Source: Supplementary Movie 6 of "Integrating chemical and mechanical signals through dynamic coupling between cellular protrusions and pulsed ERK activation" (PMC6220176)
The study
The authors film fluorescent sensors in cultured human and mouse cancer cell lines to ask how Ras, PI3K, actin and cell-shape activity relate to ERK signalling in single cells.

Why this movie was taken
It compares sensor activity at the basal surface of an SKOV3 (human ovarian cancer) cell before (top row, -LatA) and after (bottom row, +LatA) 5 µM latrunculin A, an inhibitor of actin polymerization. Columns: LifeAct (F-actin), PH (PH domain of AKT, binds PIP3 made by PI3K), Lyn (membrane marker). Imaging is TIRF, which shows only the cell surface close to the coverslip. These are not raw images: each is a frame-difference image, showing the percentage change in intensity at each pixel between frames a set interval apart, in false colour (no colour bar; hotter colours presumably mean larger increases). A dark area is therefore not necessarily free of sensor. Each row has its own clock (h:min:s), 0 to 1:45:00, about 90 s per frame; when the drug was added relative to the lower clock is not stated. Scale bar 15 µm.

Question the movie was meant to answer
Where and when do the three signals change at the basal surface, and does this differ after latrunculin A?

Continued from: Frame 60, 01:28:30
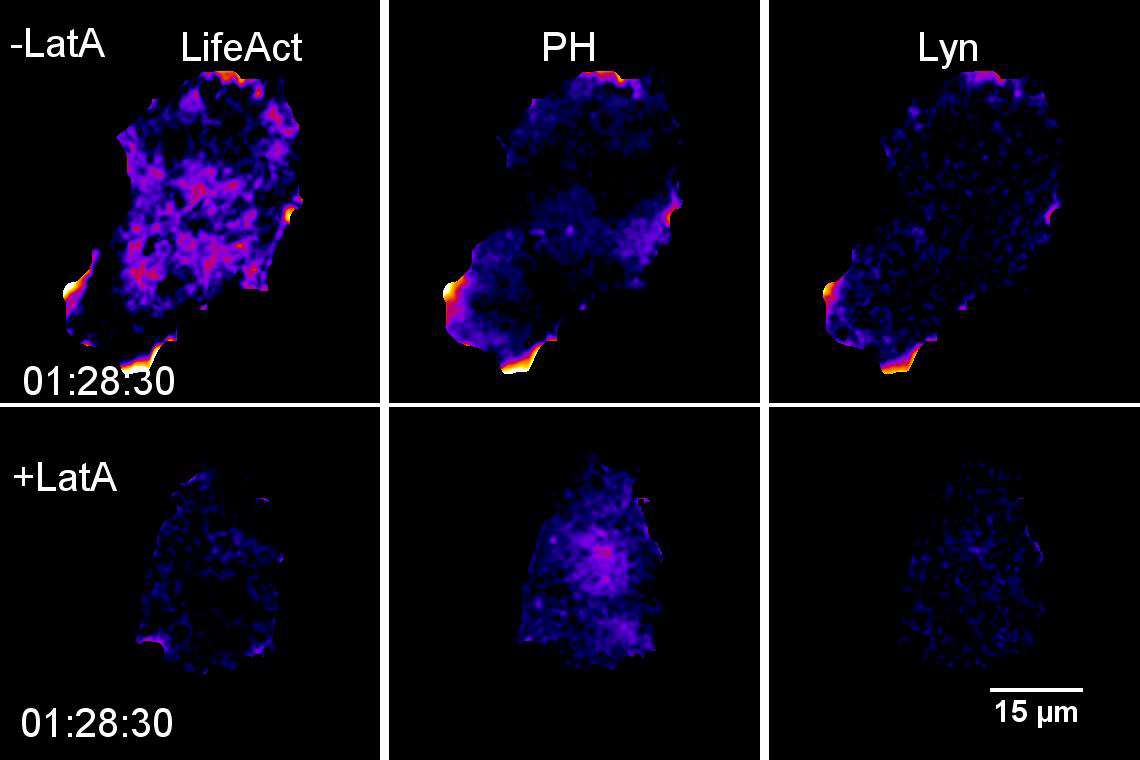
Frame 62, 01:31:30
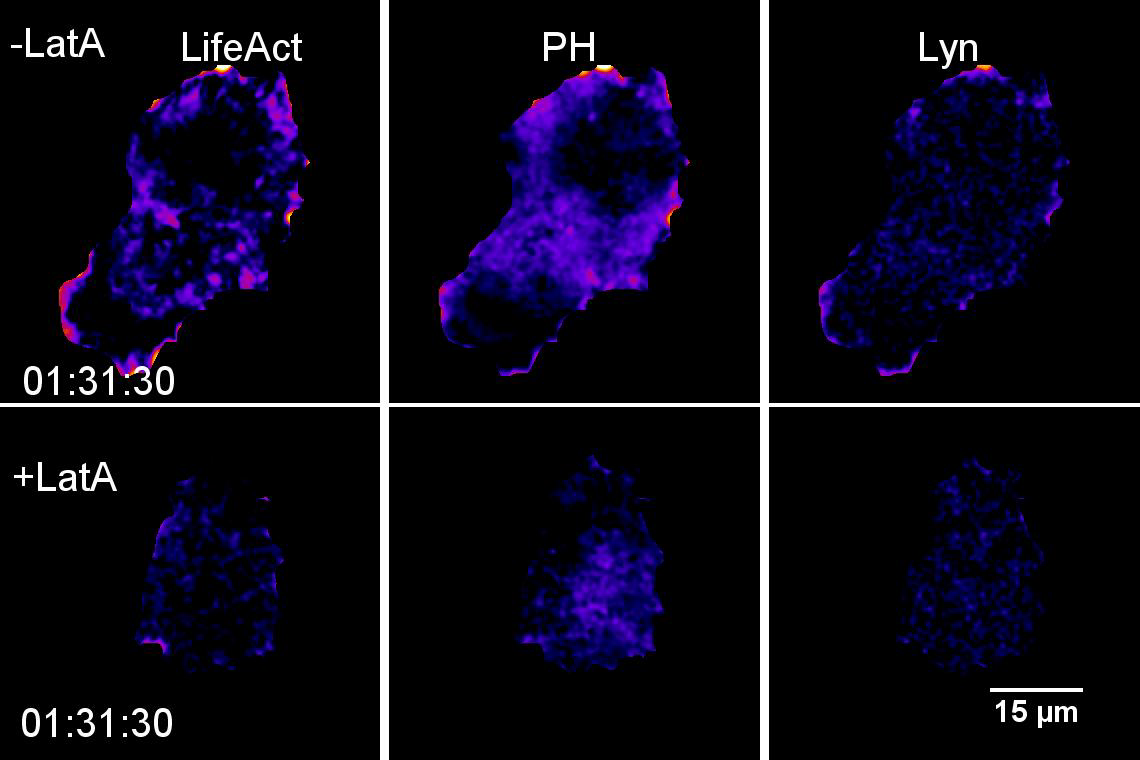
Before drug, the cell fires a new PI3K surge through its mid-body as the tail falls quiet. PH gain spreads from the right flank and centre across the waist by 90 min, while a separate zone strengthens at the upper left. The two join along the left flank by 91.5 min, forming a crescent around a quiet upper interior. Low Lyn supports true recruitment. The mid-body last surged about 15 min earlier, so its membrane has probably recovered, whereas the recently active tail interior may still be refractory. LifeAct gain in mid-body weakens as PH rises, leaving patches at the lower right, so the two again rise largely out of phase. Tail extension slows as its rim signals fall, but the top margin still advances.

In the latrunculin-treated cell, the descending wave weakens. PH gain persists in the centre at 90 min, then contracts toward the lower and right base, leaving the lobe faint. LifeAct shows no matching rise, and Lyn only a faint one across the main body.

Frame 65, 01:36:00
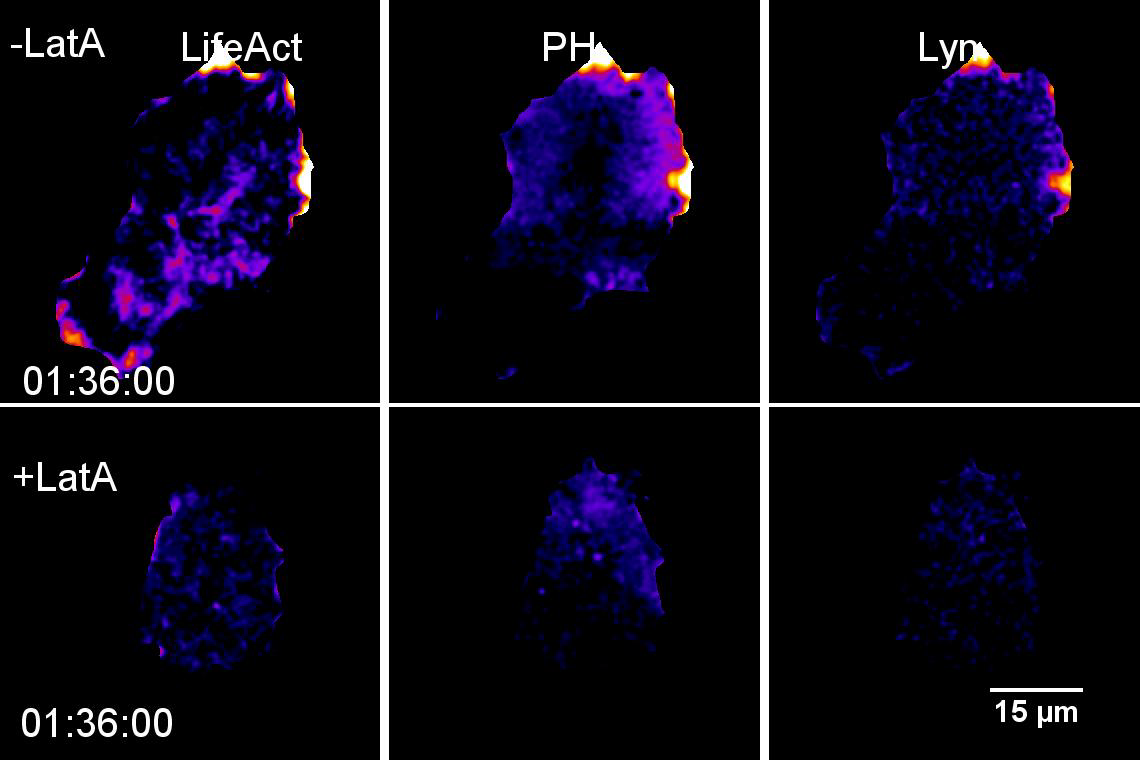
Before drug, the cell redirects protrusion to its right flank and top as PI3K activity leaves the mid-body. PH gain fades across the waist by 96 min while it strengthens along the right flank and closes in on the quiet upper interior. The right margin bulges with all three signals, most strongly from 94.5 min. PH had been rising on this flank since 85.5 min, so PIP3 probably precedes this protrusion; the top was already advancing and now speeds up. As PH gain fades, LifeAct gain builds in a diagonal band through the lower body and waist, again consistent with actin lagging by a few minutes. The tail rim loses PH and Lyn gain by 93 min but keeps bright LifeAct foci, so extension has probably given way to bundling or contraction.

In the latrunculin-treated cell, the lower base goes quiet as PH gain refills the lobe and upper right flank from about 93–94.5 min. The lobe thus keeps its 12–14 min rhythm, with little LifeAct change and low Lyn.

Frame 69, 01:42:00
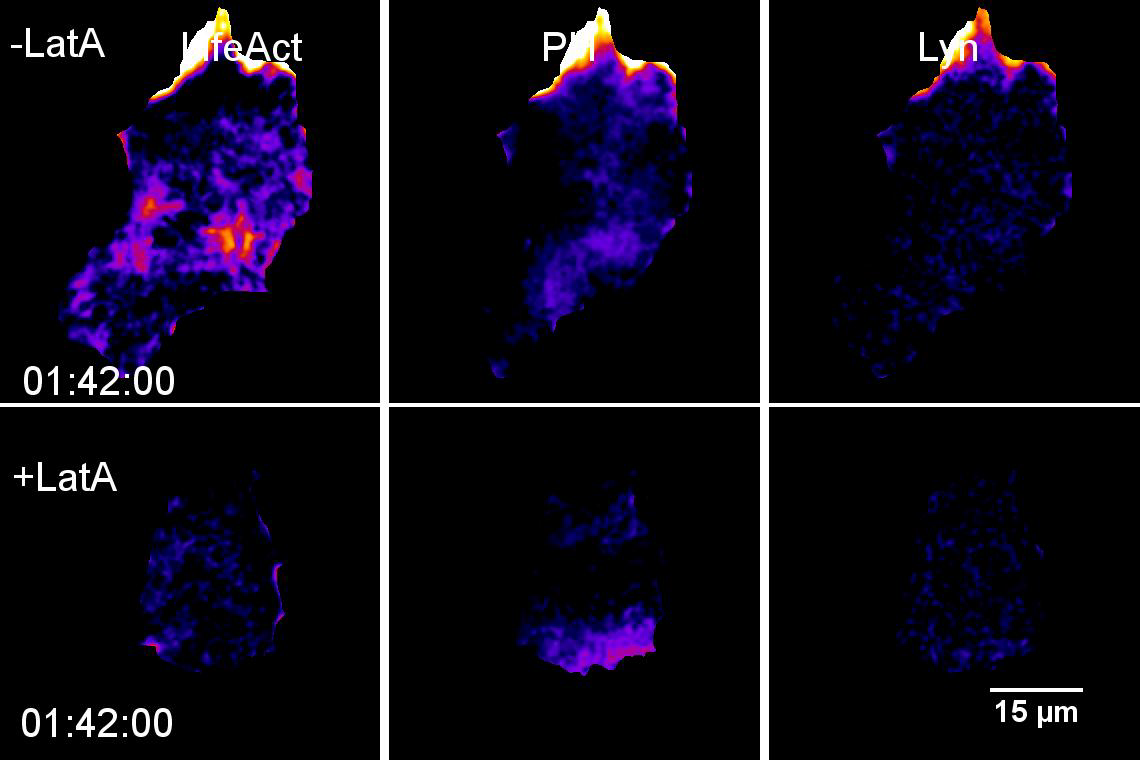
Before drug, the cell concentrates its protrusion at the top while PI3K activity restarts below. The right-flank bulge stalls as PH gain behind it fades, its rim signals nearly gone by 102 min. The top margin instead extends into a point and widens down the left shoulder with all three signals, while the tail draws in. PH gain behind the point is only weak, so this protrusion needs no fresh surge, although the upper end is already the cell's richest in PH in the raw recording. A new PH band appears across the lower mid-body at 100.5 min and strengthens by 102 min, with little Lyn. LifeAct was already rising strongly there from 99 min and overlaps the band on the right. Actin assembly here may follow the previous surge, around 90 min, or help trigger this one; the lag is not a fixed rule.

In the latrunculin-treated cell, PI3K activity passes from the lobe down the right flank, with faint gain in the lower base from 97.5 min. That base intensifies and spreads leftward by 102 min as the lobe fades. LifeAct stays weak and Lyn low, so propagation still needs little new actin.

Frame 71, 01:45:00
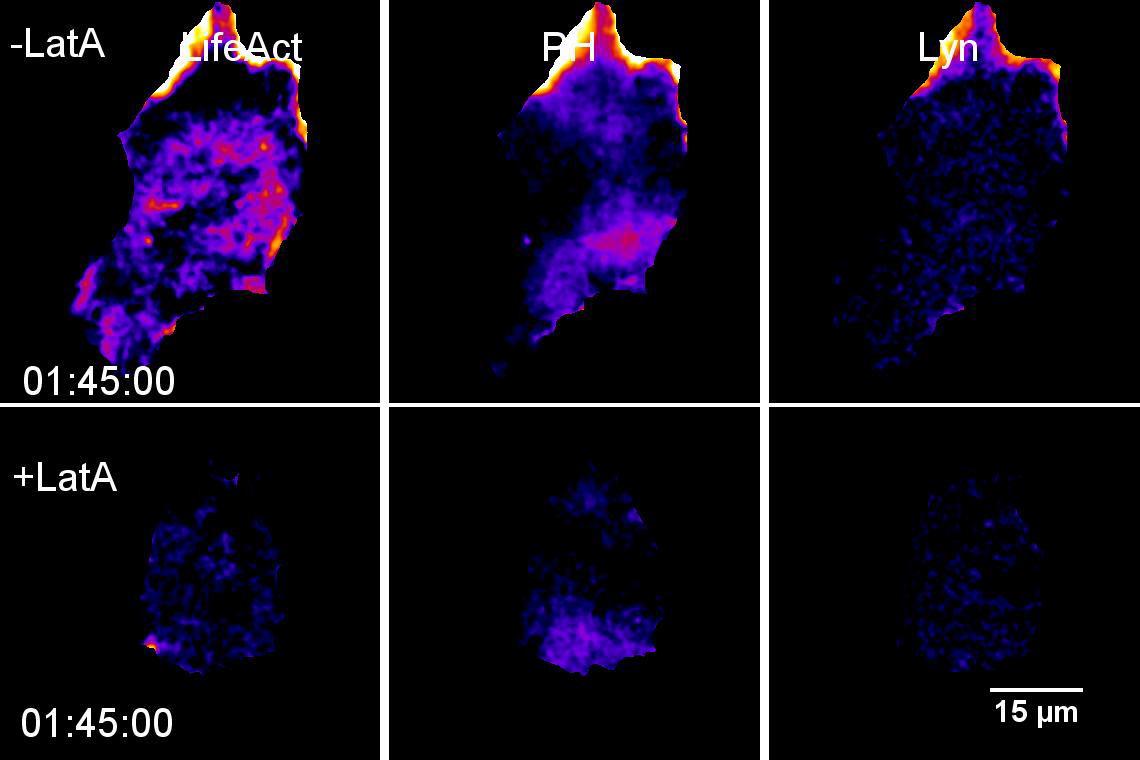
Before drug, the cell strengthens the PI3K surge in its lower mid-body and starts a second one behind the front. PH gain in the lower band climbs to a peak near the right flank by 105 min, far above Lyn. The LifeAct focus there weakens meanwhile, though it still overlaps PH, and LifeAct gain spreads through the upper mid-body and right flank, where PH rises little. The top margin keeps advancing and its rim extends down the right shoulder with all three signals. PH gain spreads behind it only after this protrusion began, at an end already rich in PIP3, so the new surge probably reinforces the front rather than starting it. LifeAct shows no gain in that zone, as expected if the peripheral actin band moves outward with the edge. The tail gains LifeAct without PH while it draws in, as in bundling or contraction.

In the latrunculin-treated cell, PH gain in the lower base moves leftward and spreads faintly up into the main body. A faint lobe gain returns by 105 min, about 12 min after its last start, but the movie ends before it can be confirmed. LifeAct rises only at one corner and Lyn stays low, so PI3K activity still travels without a matching actin rise or protrusion.

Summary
The SKOV3 basal membrane behaves like an excitable sheet. PI3K activity, read as PH recruitment above Lyn, surges locally, spreads and dies out, probably through self-amplification followed by delayed inhibition and recovery. Each image compares averages about 6 min apart and shows only gains, so fine ordering and steady levels are hidden.

Before latrunculin, PH waves crossed the base repeatedly: mid-cell by 18 min, upper left at 40–45, a crescent at 51–54, the tail at 63–67 and 75–80, and mid-body at 90 and 105. Protrusions gained all three signals: the lower right near 24 min, the top from about 37 with pauses, the tail from about 67 and most strongly at 82–90, and a pointed top extension at 100–105. The raw recording of this cell adds a standing front: PH, nearly uniform at first, became more than twice as high at the upper end as in the tail by 60 min, so waves ran over a persistent polarity.

In latrunculin, PH waves continued to the end, returning at many sites every 10–15 min with some missed rounds, though none matched the strong first one. LifeAct gains were weak and no sustained protrusion formed. Lyn rose only faintly, in the same places as PH. The narrow upper lobe seemed to shorten by several micrometres.

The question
The movie answers this partly. Before drug, all three signals rise together at advancing margins (0, 58:30, 105 min), where new membrane contact contributes. Inside the cell, PH forms travelling zones and LifeAct forms patches, often in different places (36, 82:30, 105 min). Lyn follows PH weakly, from slight contact changes or spill between channels, while LifeAct does not follow it. After drug, the shared rim gains largely vanish and LifeAct gains weaken, but PH zones still travel (0, 36, 82:30, 105 min). The contrast is clear: PI3K waves need neither protrusion nor a matching actin rise. This agrees with Dictyostelium, where PIP3 patches persist in latrunculin while a sensor of cytoskeletal activity falls silent (PMC6413885). It is less clear that they need no actin at all, since residual filaments may remain, the movie shows one example, and difference images hide steady levels and losses.

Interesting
1. The waves in latrunculin have no fixed pacemaker. Activity mostly passes between base and lobe along continuous bands: up the left flank into the lobe (66–67:30), up the right flank (79:30–82:30), and down from the lobe (84–88:30, 97:30–102). Isolated starts are few; the main body at 27 min is the clearest. Membrane recovery probably sets timing and route. I am moderately sure. Faster imaging with a Ras sensor, plus local optogenetic Ras or PI3K triggering at varied intervals, would measure the refractory period.

2. Before drug, interior LifeAct and PH gains are largely out of phase. In the raw recording, deep-interior LifeAct tends to fall while PH climbs and to rise about 10 min later. Recovery from that dip may therefore explain much of the late LifeAct gain (58:30, 82:30, 96 min), although late assembly is possible. The correlations are modest, so I am only moderately sure. Arp2/3 or myosin sensors with PI3K inhibition would separate these. Behind the advancing front (105 min), LifeAct probably fails to rise because the peripheral actin band moves outward with the edge.

3. Protrusions may start in two ways: tail extension followed PH surges (63–67, 75–82 min), whereas the top advanced before broad PH gain came (100–105 min). The top, however, already held the most PIP3, so it may need no surge. I have low confidence, from few events. Acute PI3K inhibition would test whether both kinds depend on PIP3.

